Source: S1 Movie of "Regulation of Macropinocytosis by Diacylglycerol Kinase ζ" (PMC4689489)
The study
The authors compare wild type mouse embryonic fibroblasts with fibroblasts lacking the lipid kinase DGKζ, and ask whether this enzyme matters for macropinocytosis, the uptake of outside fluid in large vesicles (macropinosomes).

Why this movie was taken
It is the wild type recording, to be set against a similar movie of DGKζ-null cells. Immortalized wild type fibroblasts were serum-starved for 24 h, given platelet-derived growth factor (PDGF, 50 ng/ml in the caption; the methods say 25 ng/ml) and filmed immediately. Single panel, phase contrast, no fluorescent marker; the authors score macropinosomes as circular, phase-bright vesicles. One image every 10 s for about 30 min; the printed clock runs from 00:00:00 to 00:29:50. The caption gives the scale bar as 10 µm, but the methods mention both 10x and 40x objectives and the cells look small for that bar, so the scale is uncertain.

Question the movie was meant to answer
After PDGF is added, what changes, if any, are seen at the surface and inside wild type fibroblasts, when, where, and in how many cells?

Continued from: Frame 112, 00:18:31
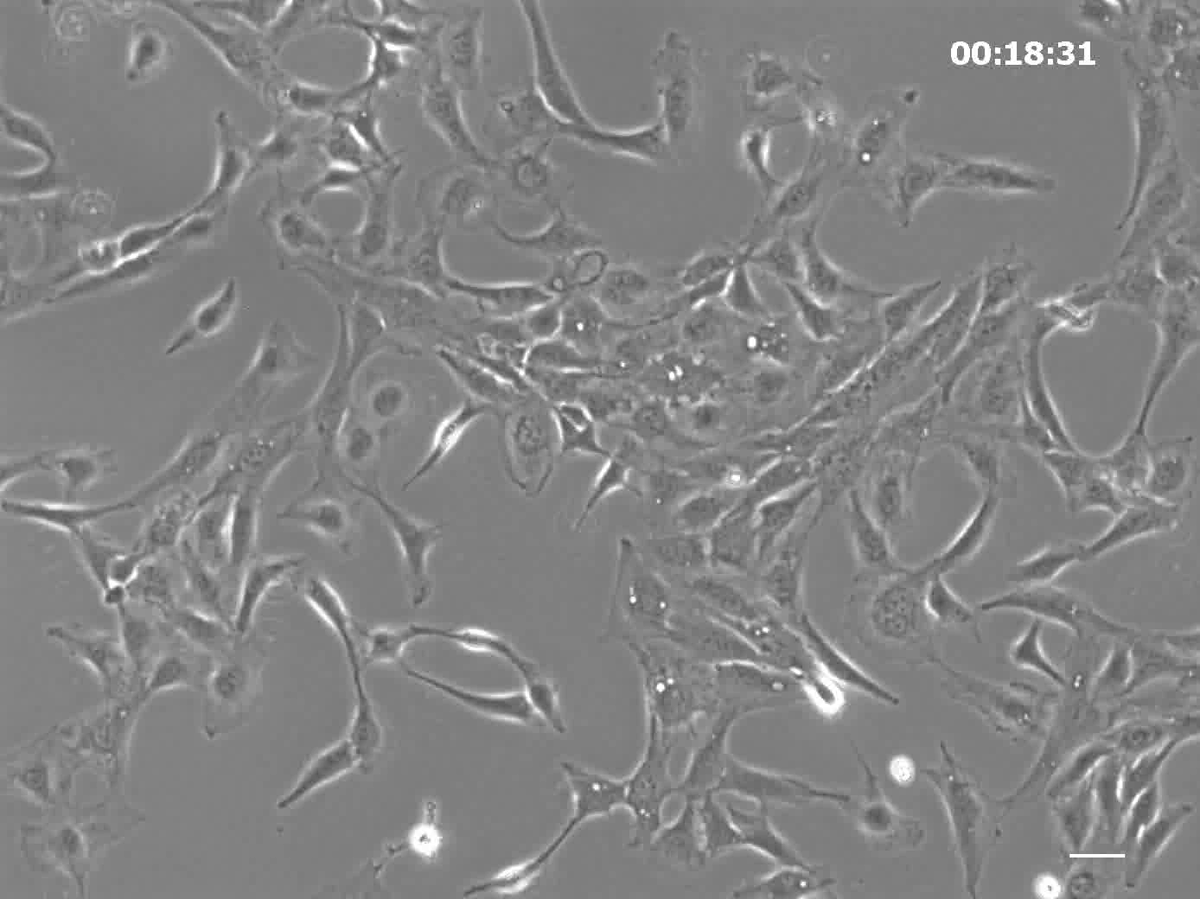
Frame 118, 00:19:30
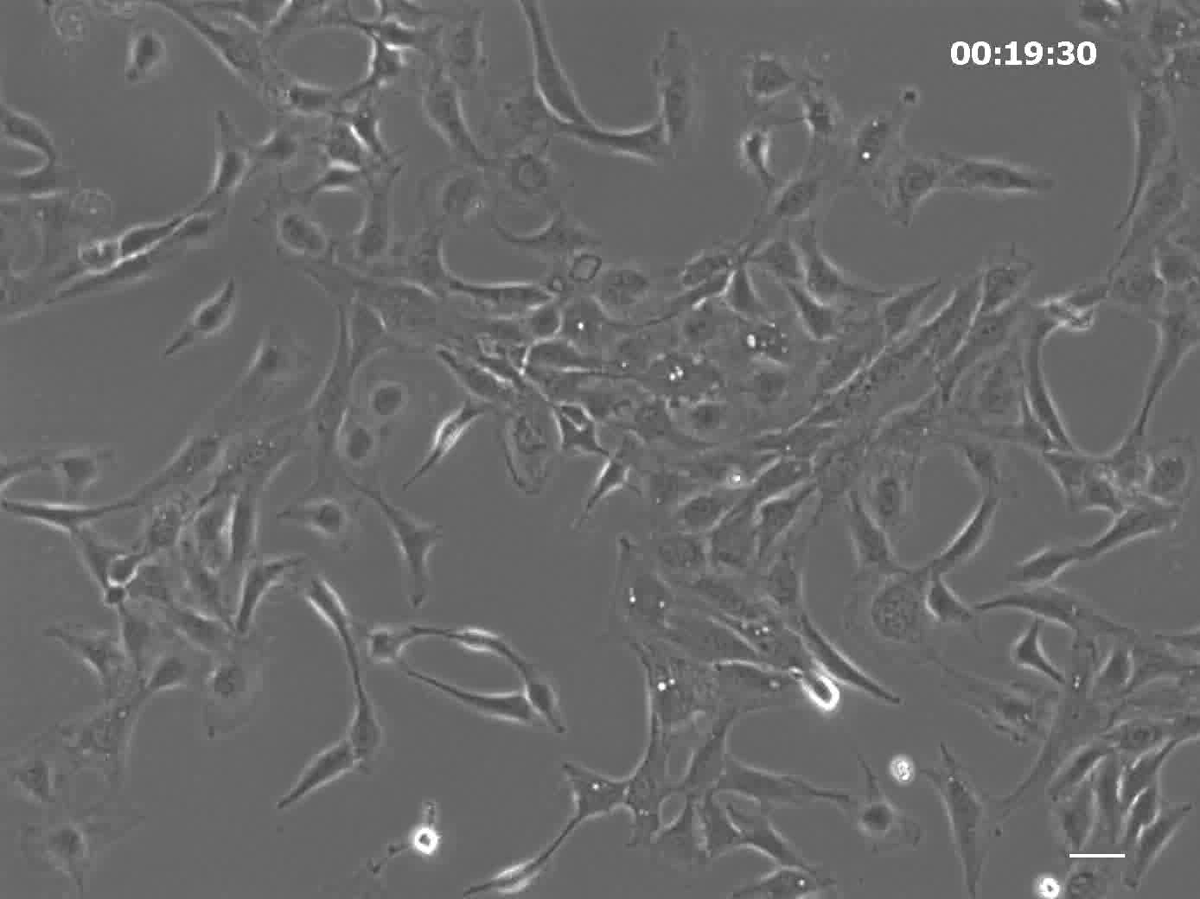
One late circular ruffle is tightening while the fibroblasts otherwise mostly hold their macropinosomes. At the upper edge of the central sheet, the dark-walled ring that formed by 18:31 shrinks gradually over this minute and goes from a smooth oval to a smaller, more angular loop. It stays open, with no phase-bright vesicle in its place, so it has not visibly produced a macropinosome. Probably actin is still being assembled and turned over along the wall as it moves inward; the corners suggest uneven constriction or local anchorage.

Inside the central sheet, the bright vesicles remain discrete and conspicuous even though illumination has dimmed, which supports their earlier growth being more than a brightness effect. The clustered ones shift slightly against each other, and the pair in the broad cell below stays side by side; neither shows clear fusion. Sealed compartments jostled in the cytoplasm would behave this way. No fresh wave of ruffling appears, so surface activity remains sparse and local.

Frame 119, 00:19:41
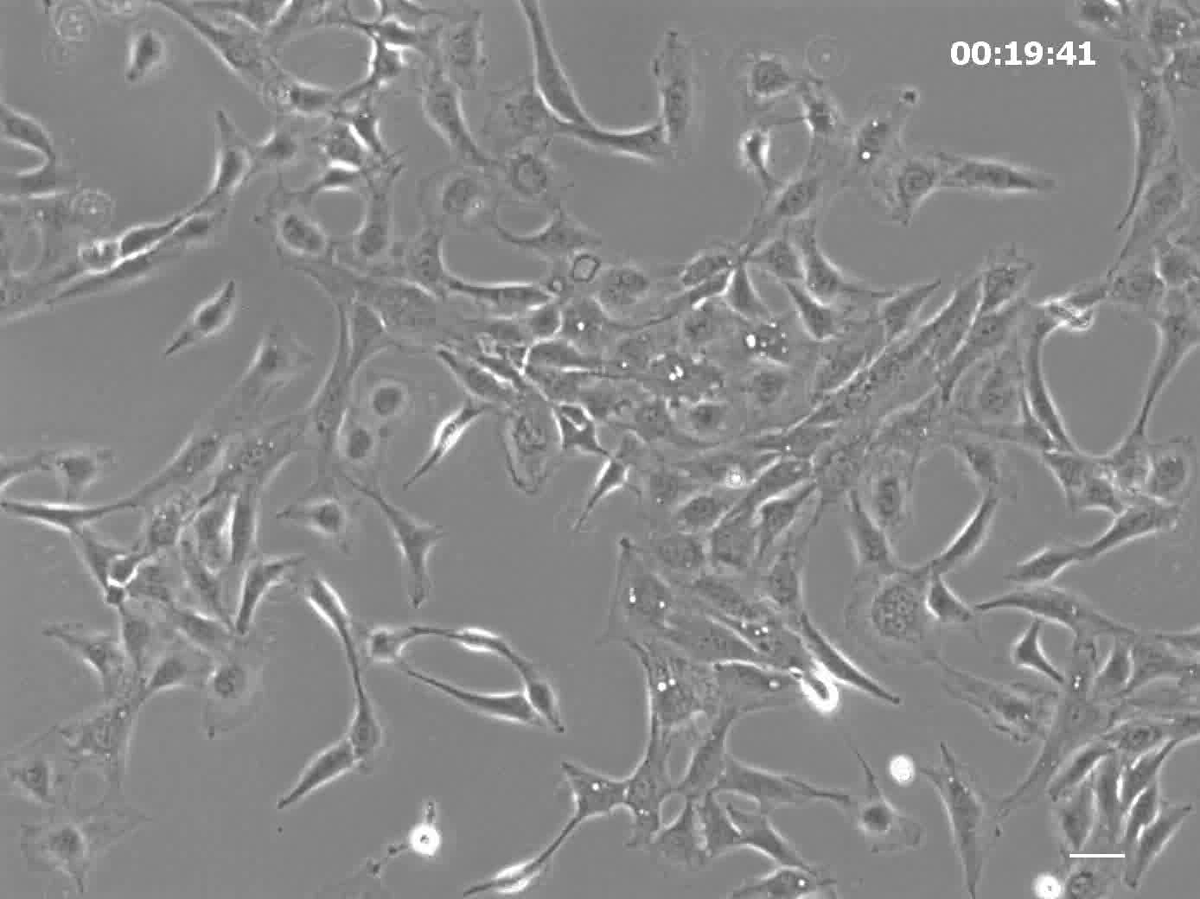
The fibroblasts did not visibly change over these 10 s. The late circular ruffle at the upper edge of the central sheet stays open at about the same size, and the phase-bright vesicles in the sheet and in the broad cells below it keep their number and grouping, with no clear fusion or new uptake. The whole field brightens, including the cell-free gaps, so sharper margins and granules here reflect illumination rather than renewed ruffling.

In the left-hand group, a few spread cells hold small clusters of round, vesicle-like spots beside the nucleus. These were already there 10 s earlier, so they are not a fresh response; they may be small macropinosomes or ordinary endolysosomes, which phase contrast alone cannot separate. The neighbouring spindle cells keep their smooth outlines. This stillness fits ring closure and vesicle maturation that take minutes, and says little about whether PDGF signalling has ended.

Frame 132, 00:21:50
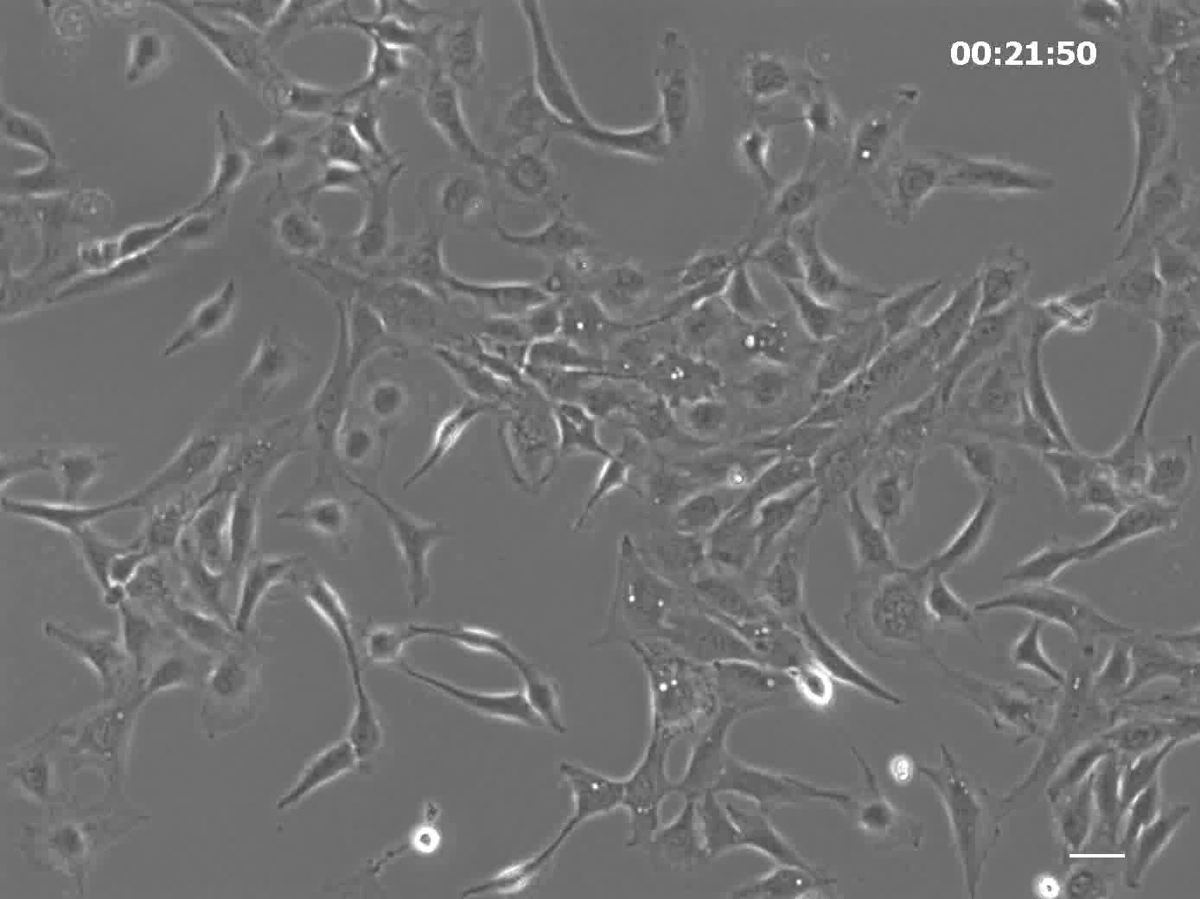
The last prominent circular ruffle has finished closing, and its end is easy to follow. At the upper edge of the central sheet, the fibroblast's dark-walled loop narrows steadily through about 20:41, is a tiny ring with a bright centre near 21:11, and by 21:50 has given way to a small pale patch with one bright speck. Actin turnover probably drew the wall inward until the ruffle collapsed or sealed. The speck could be a new, small macropinosome, but leftover membrane folds would look similar, and no large vesicle appears. The dark knob at the tip of the upper-right cell also flattens into a curved edge by the end, fitting a transient ruffle.

Existing phase-bright vesicles in the central sheet and broad cells below stay discrete, without clear fusion. The broad cell that holds the large pair is changing, however: its cytoplasm becomes coarser and its free edge more concave and bright, while its neighbour's texture stays the same. This may mean that it is contracting and thickening, or filling with small vesicles; phase contrast cannot separate these. The final overall dimming is illumination, not vesicle loss.

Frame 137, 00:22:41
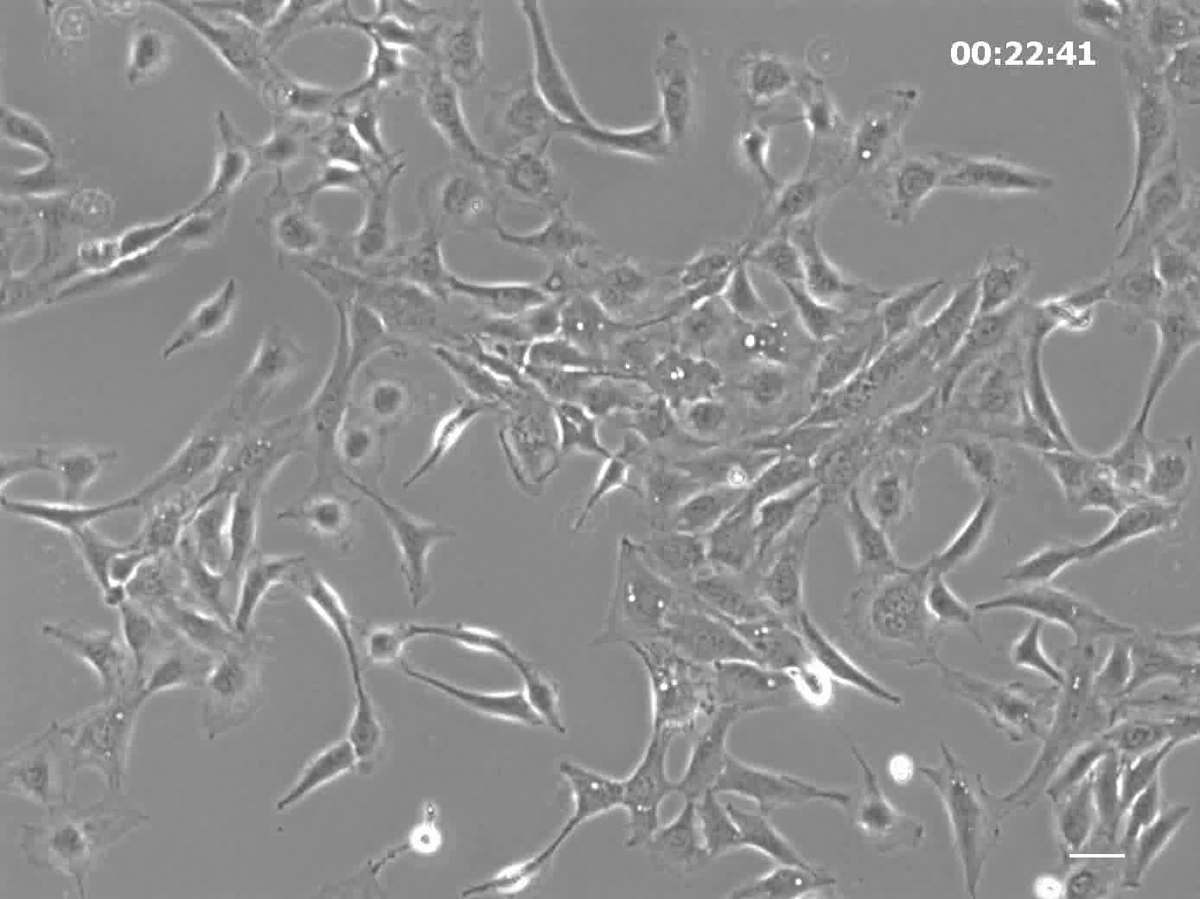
The fibroblasts are mostly in a holding phase, keeping the vesicles they have already made while surface remodelling stays low. In the central sheet, the phase-bright vesicles persist as separate bodies, and the small group in the broad cell below also remains, with only slight shifts and no clear fusion or loss. Sealed macropinosomes jostled in the cytoplasm would behave this way, since their maturation appears slow compared with 50 s.

Where the last prominent circular ruffle closed, the patch of pale specks becomes hard to distinguish and no large vesicle takes its place. This slightly favours leftover membrane folds flattening as their actin disassembles, though small macropinosomes moving out of focus or shrinking could also be lost from view.

The spread and spindle cells on the left keep their outlines. Their sharper margins come with brighter illumination across cells and gaps alike, so they are not evidence of a second PDGF-driven wave.

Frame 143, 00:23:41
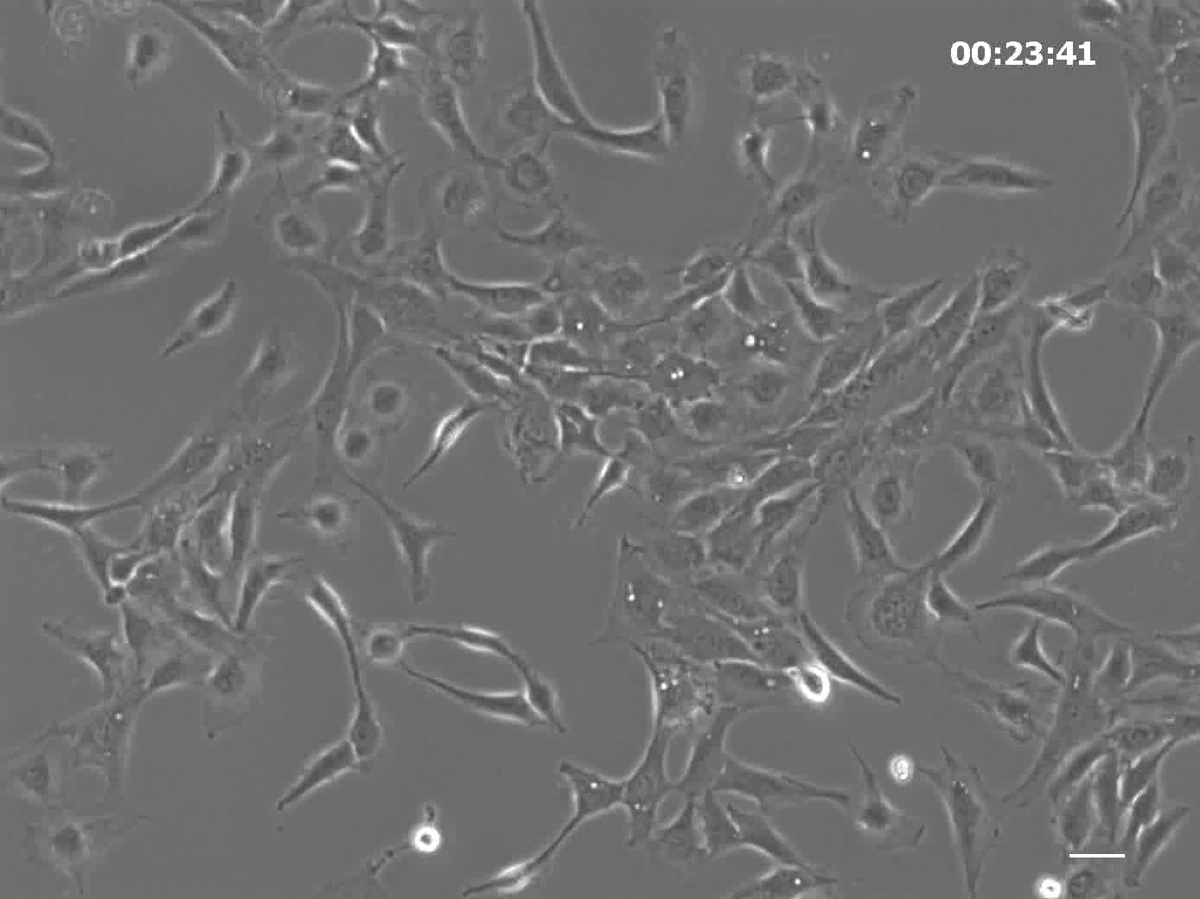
The fibroblasts mostly hold the vesicles they have, but two cells still remodel. At the sheet's left margin, one spread cell keeps a smooth, dark border until about 22:50; it then crumples into a beaded line with small bright specks by 23:20, and the cell's lower tip draws in. This looks like a ruffling edge folding and collapsing, probably as its actin is reorganised. The specks are too small and irregular to call macropinosomes.

In the crowded group at the left, a pale, elongated body emerges beside a nucleus from about 23:00 and brightens by 23:41. No ring is seen closing over it here, so it may be a late macropinosome, merging smaller vesicles, or one rising into focus.

In the central sheet, the phase-bright vesicles remain separate and in nearly the same arrangement, as does the single large vesicle in a cell at the upper right. Sealed macropinosomes that mature over many minutes would look like this, although persistence alone does not prove they are sealed. The late dimming affects gaps and cells alike, so it is illumination, not vesicle loss.

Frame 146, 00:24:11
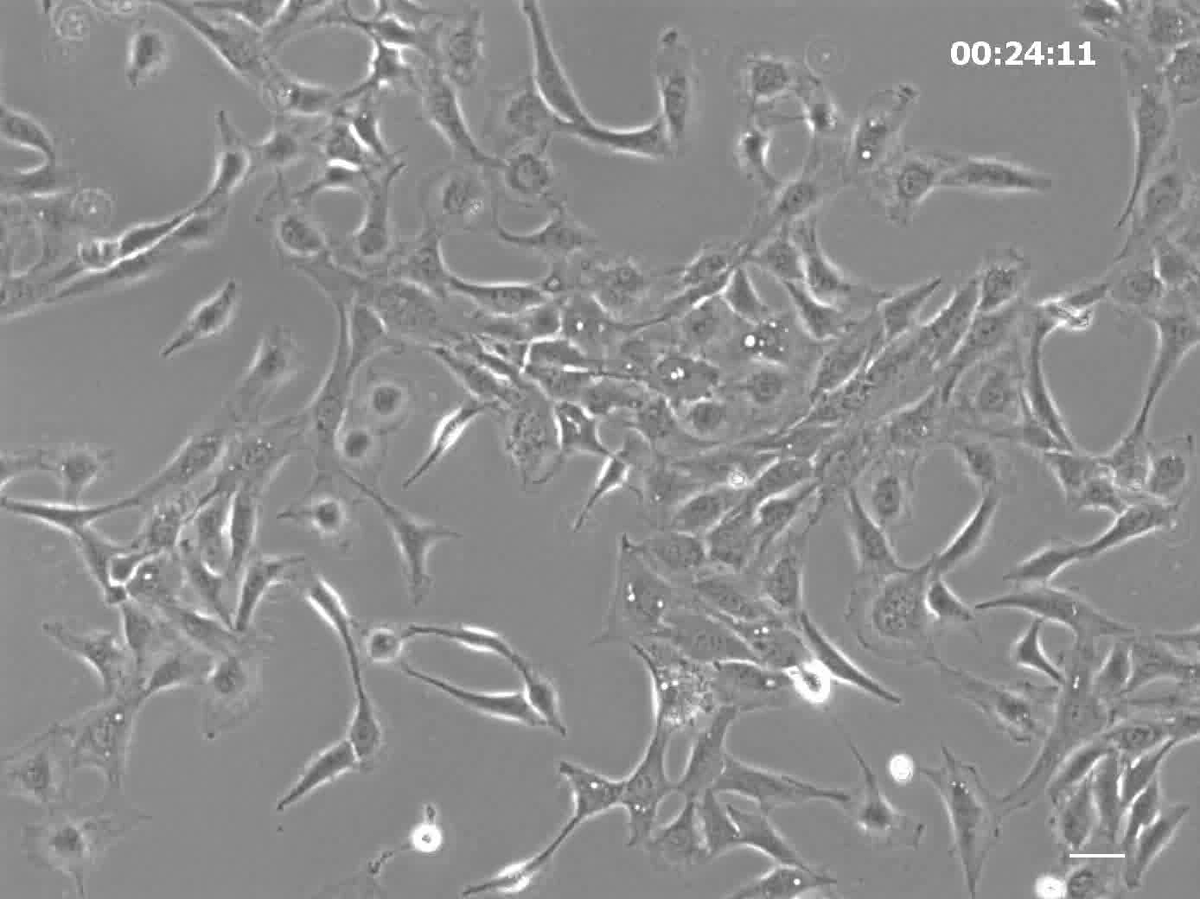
One fibroblast in the crowded left-hand group gains a distinct vesicle over these 30 s, while the others keep theirs and raise no new circular ruffle. Its elongated, pale body rounds up beside the nucleus and brightens by more than half, more than the general rise in illumination can explain. Rounding fits a fluid-filled compartment relaxing into a sphere, but whether it is a new macropinosome or a product of smaller vesicles fusing cannot be told.

In the central sheet, one cell holds a large phase-bright vesicle beside several smaller ones, and a neighbouring cell holds two that nearly touch. Neither group merges or rearranges clearly. In other cells, macropinosomes need Rab GTPases, tethers and SNARE proteins to fuse, so closeness alone would not make these vesicles join. Their unequal sizes could reflect different ruffle sizes, earlier fusion or uneven shrinkage. The crumpled border at the sheet's left margin stays beaded without drawing in further.

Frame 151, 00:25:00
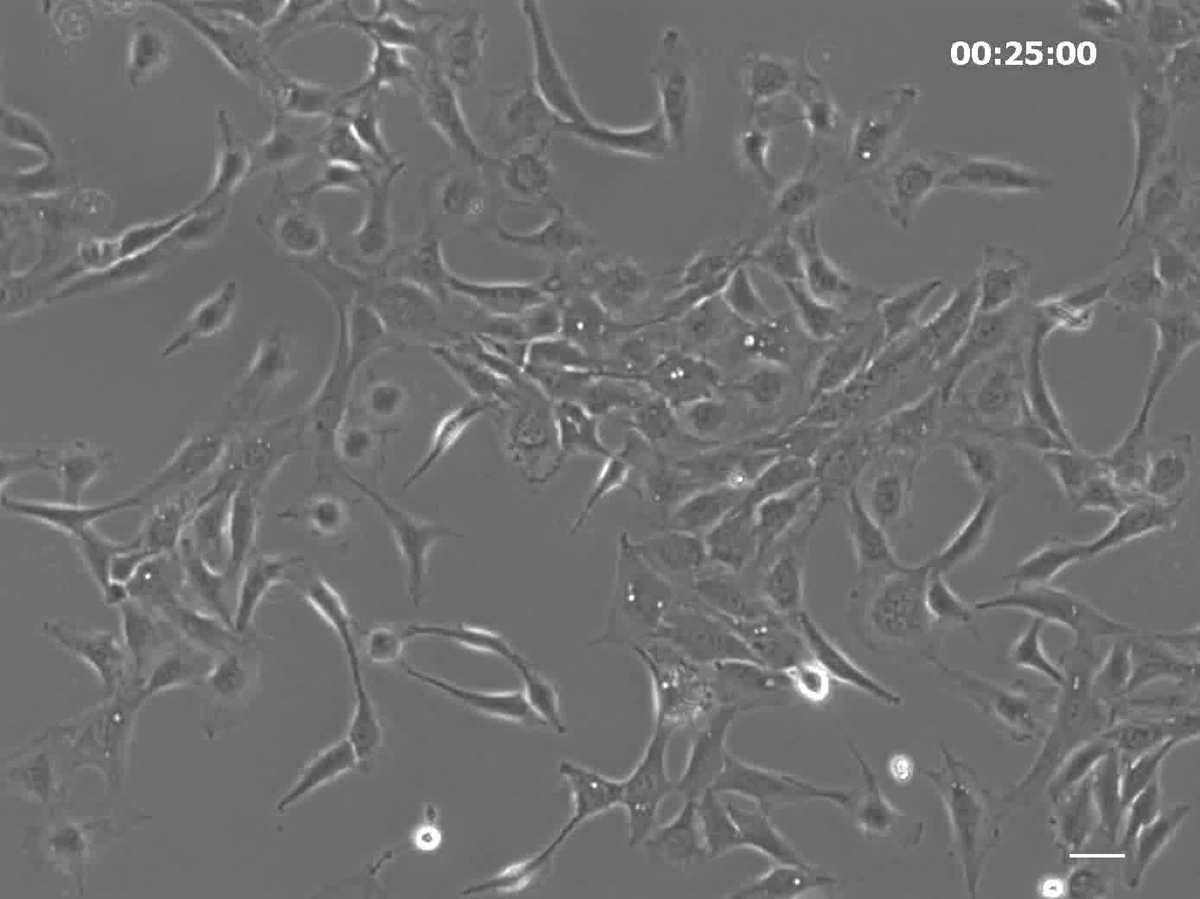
The fibroblasts raise no new circular ruffle over these 49 s, but vesicles in two regions still change. In the broad cell below the sheet that has become granular, another bright body appears above the smaller of its paired vesicles and by 25:00 nearly touches it, perhaps vesicles gathering toward fusion. In the crowded left-hand group, the recently rounded vesicle stays compact beside its nucleus, while a second one, lower in the group, goes on brightening slowly, as enlargement by fusion or swelling would produce. Neither has a visible ruffle above it, so late growth need not mean fresh uptake.

In the central sheet, the large phase-bright vesicle and its smaller neighbours stay separate, as does the nearly touching pair in the adjacent cell. At the sheet's left margin, the crumpled cell gathers a dark ridge near its nucleus, so its surface is still remodelling. Nearby spindle and stellate cells keep their processes. PDGF signalling may have weakened through receptor internalisation or feedback, as known in other fibroblasts, but phase contrast cannot test that. The field-wide dimming does not show ruffles disassembling.

